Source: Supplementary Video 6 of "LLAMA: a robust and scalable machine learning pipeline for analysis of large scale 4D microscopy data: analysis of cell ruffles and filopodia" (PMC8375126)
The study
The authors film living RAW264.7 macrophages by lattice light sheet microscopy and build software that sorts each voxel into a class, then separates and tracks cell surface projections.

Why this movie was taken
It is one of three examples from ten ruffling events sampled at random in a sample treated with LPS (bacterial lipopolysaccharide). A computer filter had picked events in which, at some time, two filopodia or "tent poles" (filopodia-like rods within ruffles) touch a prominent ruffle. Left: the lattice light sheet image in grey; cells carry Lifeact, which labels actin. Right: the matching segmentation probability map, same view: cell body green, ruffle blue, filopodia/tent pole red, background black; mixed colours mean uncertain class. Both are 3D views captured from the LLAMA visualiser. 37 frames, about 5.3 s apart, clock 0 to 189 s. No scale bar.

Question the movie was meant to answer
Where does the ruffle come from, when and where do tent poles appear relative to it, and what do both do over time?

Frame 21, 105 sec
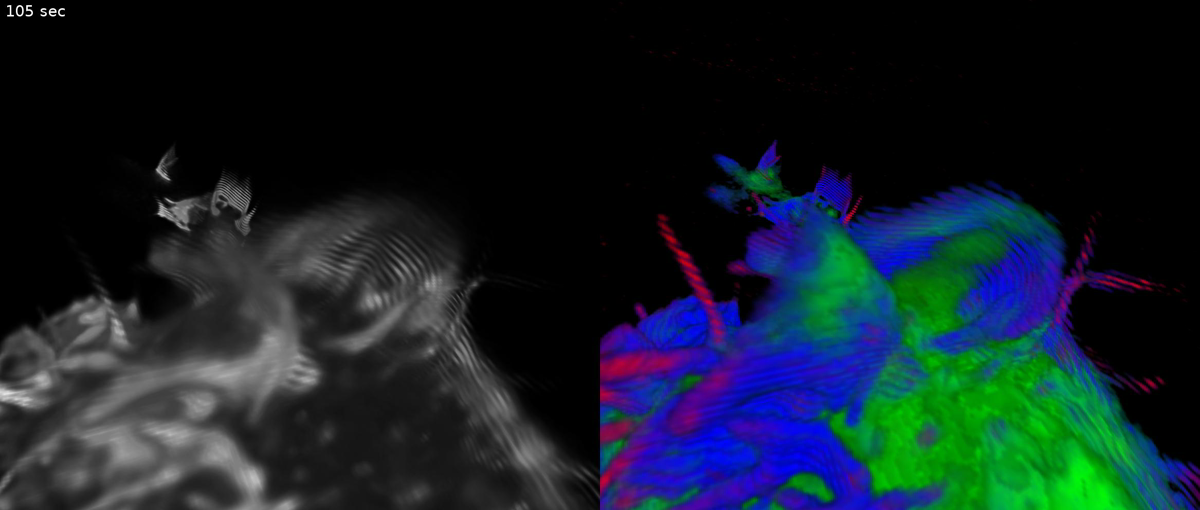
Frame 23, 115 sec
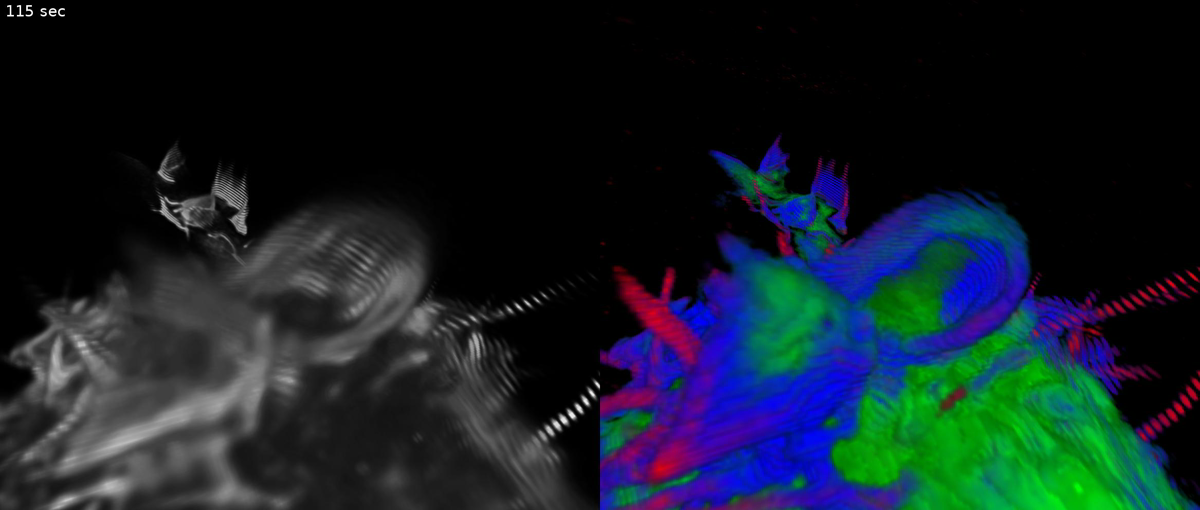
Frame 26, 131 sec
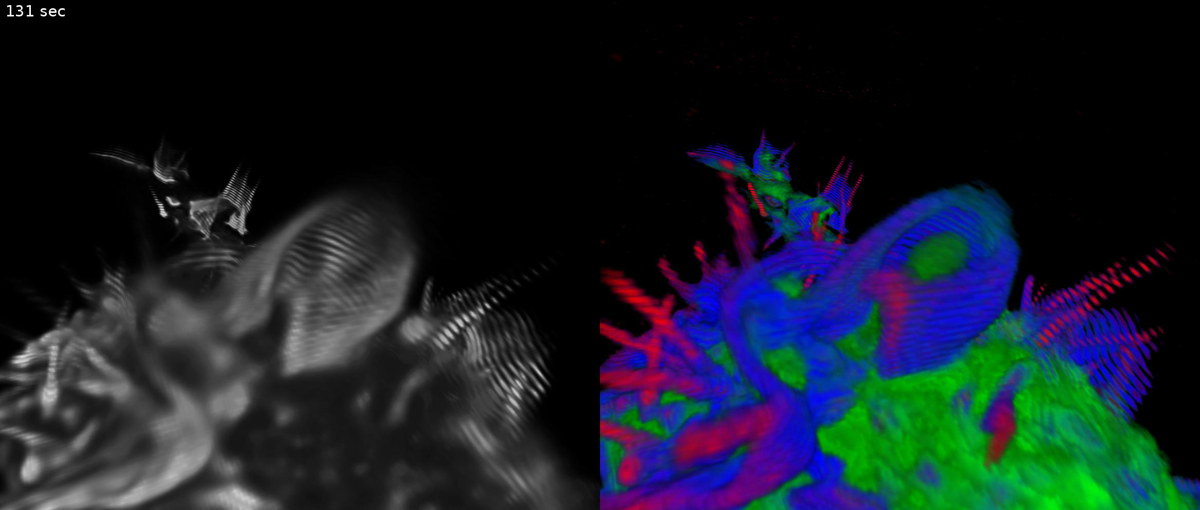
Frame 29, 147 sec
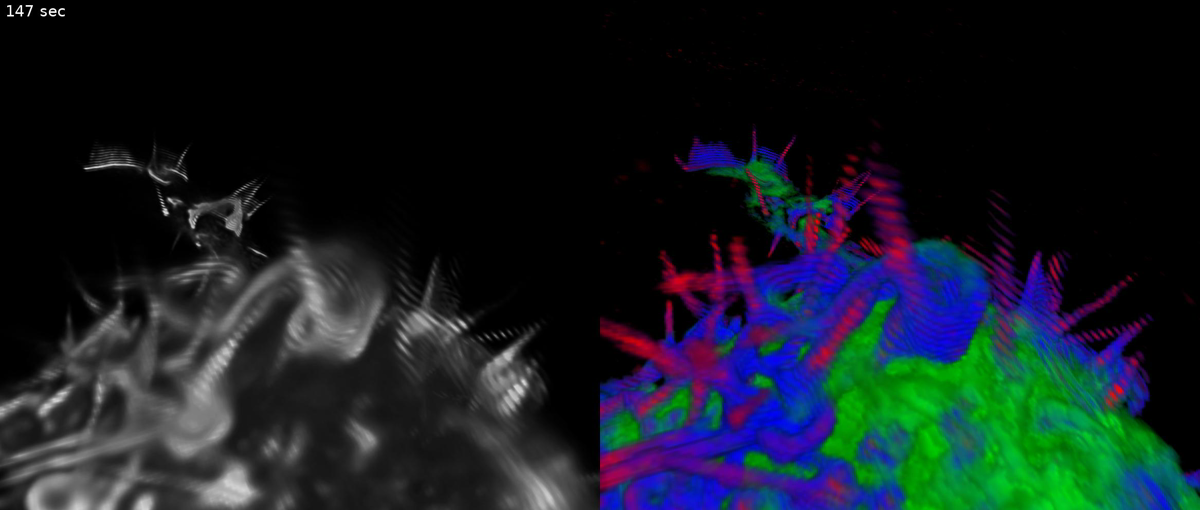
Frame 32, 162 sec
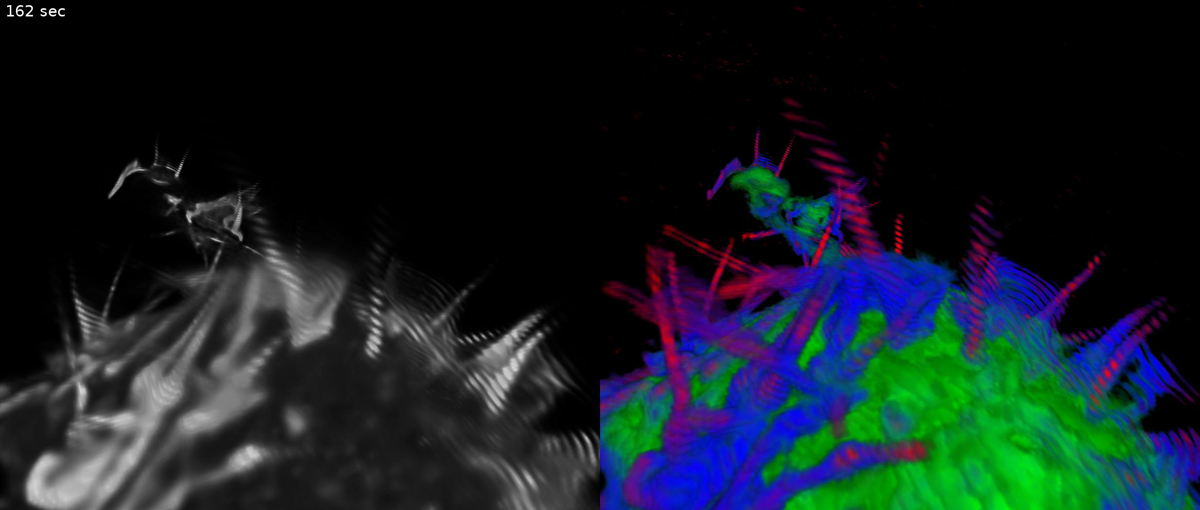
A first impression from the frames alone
A lone actin rod arises from a low surface ridge, sweeps around its base and stands up without any sheet. In the frames, a low ridge gains a short tent-pole-class end at 110-115 s and thickens by 126 s. Its outer end then seems to swing in one rotational sense: obliquely one way at 120-126 s, nearly straight down at 131 s, the other way at 136 s, and upright by 141-147 s. The upright rod stays until about 178 s. Filopodia in other cells are known to rotate and bend at their bases. What stands out here is a bundle that first lies along the cortex and is then erected, away from any ruffle. Inference: a tangential cortical bundle may be one source of tent poles, raised by cortical flow or torque at its base. The main doubt is identity, because the jump from 136 to 141 s is large and two rods could be involved.

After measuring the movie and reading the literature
A lone macrophage filopodium seems to swing around
In one event, a thin actin spike beside a shrinking macrophage ruffle changes its apparent direction, which filopodia are known to do; the movie cannot show whether it first lay flat on the cell and was then raised.

The test that this finding needs, the rod's elevation in the raw 3D volume, cannot be run on a rendered movie. What follows rests on one rod in one of four event movies.

Beside the retracting cup, a thin actin ridge appears by about 105 s and lengthens over the next half minute. The first reader saw it gain a tent-pole-class end, sweep round and stand upright. The beginning is real. In the class map the red part turns from 140 to 62 degrees on screen between frames 23 and 27 and grows from 26 to 76 pixels, while its root shifts slowly in the frames measured cleanly.

The two panels disagree, however. The grey shaft turns only from 147 to 124 degrees. The larger swing lies in the distal red segment, whose grey is near the level of the cell body. I first took this as a sign that the segment stands off the cell toward the viewer. A control does not allow that: 68 of 126 red rod detections over cell bodies also have a dim end, and 19 are dim at both. Dimness is a habit of this display and classifier and tells nothing about depth. Fig. 2 shows static foreground poles with broad red ends, which fits but does not decide.

A leaning filopodium that tilts past the viewing axis remains the simplest reading, because it gives a large jump on screen and a short bright figure on the way, as in frame 28. It is inferred, not shown. Two rods are the main rival: the foot in frame 28 continues the earlier root, but only faint streaks follow in frames 29-30, and the later rod stands further left. Nor is the site free of sheets; a cup rim and a small veil are close.

One of three other event movies, MOESM6, has a comparable one-frame swing; none shows a rod lying flat and then raised. The paper reports rapid twisting of pole pairs in 9 of 10 sampled events, but not this rod, and none of its five figures plots rod direction. Leijnse and colleagues describe filopodial sweeping and cite macrophages at 0.191 Hz. That period, about 5.2 s, nearly equals the frame interval, so speed and sense of rotation cannot be read here.

The finding is a partly confirmed change in direction of a filopodium, a known kind of motion. Erection of a cortical bundle, and torque or flow at its base, are untested and unsupported.

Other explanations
1. Two rods: the first retracts or disappears in frames 27-28 and another stands nearby (about 25%). For: one-frame jump, foot about 25 px further left in frame 29. Against: the foot in frame 28 continues the earlier root.
2. A tangential bundle is physically erected (about 6%). For: the grey ridge looks low in frames 21-24 and is blue/green in the class map. Against: a foreshortened rod looks the same; 0 of 3 other event movies show it. Not excluded, because depth is missing.
3. Classifier halo makes most of the swing, while the real shaft turns little, about 23 deg to frame 27 (about 9%). For: grey angle against class-map angle, 19 of 126 rods dim at both ends. Against: faint grey inside the frame 27 segment and a real bright object in frame 28.
For all: motion during the scan may bend the shape (inference). Rotation sense is unresolved: the macrophage sweep cited by Leijnse et al. (0.191 Hz, about 5.2 s) almost equals the 5.3 s frame interval.

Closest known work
Nearest opened: PMC8960877 (passages; Leijnse 2022). Filopodia rotate, sweep and buckle by twist of the actin shaft in several cell types; it cites Zidovska & Sackmann 2011 (not opened) for macrophage filopodia sweeping at 1.2 rad/s. Same: rod sweeping about its base. Left as new: only that this one is on an LPS-treated RAW264.7 cell beside a retracting ruffle.
PMC8375126 (source, opened): twisting of pole pairs after collapse; differs in being pairs.
PMC8355319 (passages): RAW cells show tent-pole-like filopodial extensions; the passages read do not describe a rod raised from the cortex.
PMC5736583 (abstract only): growth cone filopodia with right-screw rotation.
Condon 2018, the original tent pole paper: not reached, so its account of pole origin is unchecked.

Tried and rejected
Global gain change at frame 28: rejected near the rod. Root tracking in frames 21, 22, 25, 28: discarded for merging or crop edge. Width against silhouette rods: no usable reference. Dim distal grey as evidence for depth: withdrawn after the control (68 of 126). Rotation sense: abandoned because of possible missed whole turns. MOESM4 as an event movie: it is a demonstration.

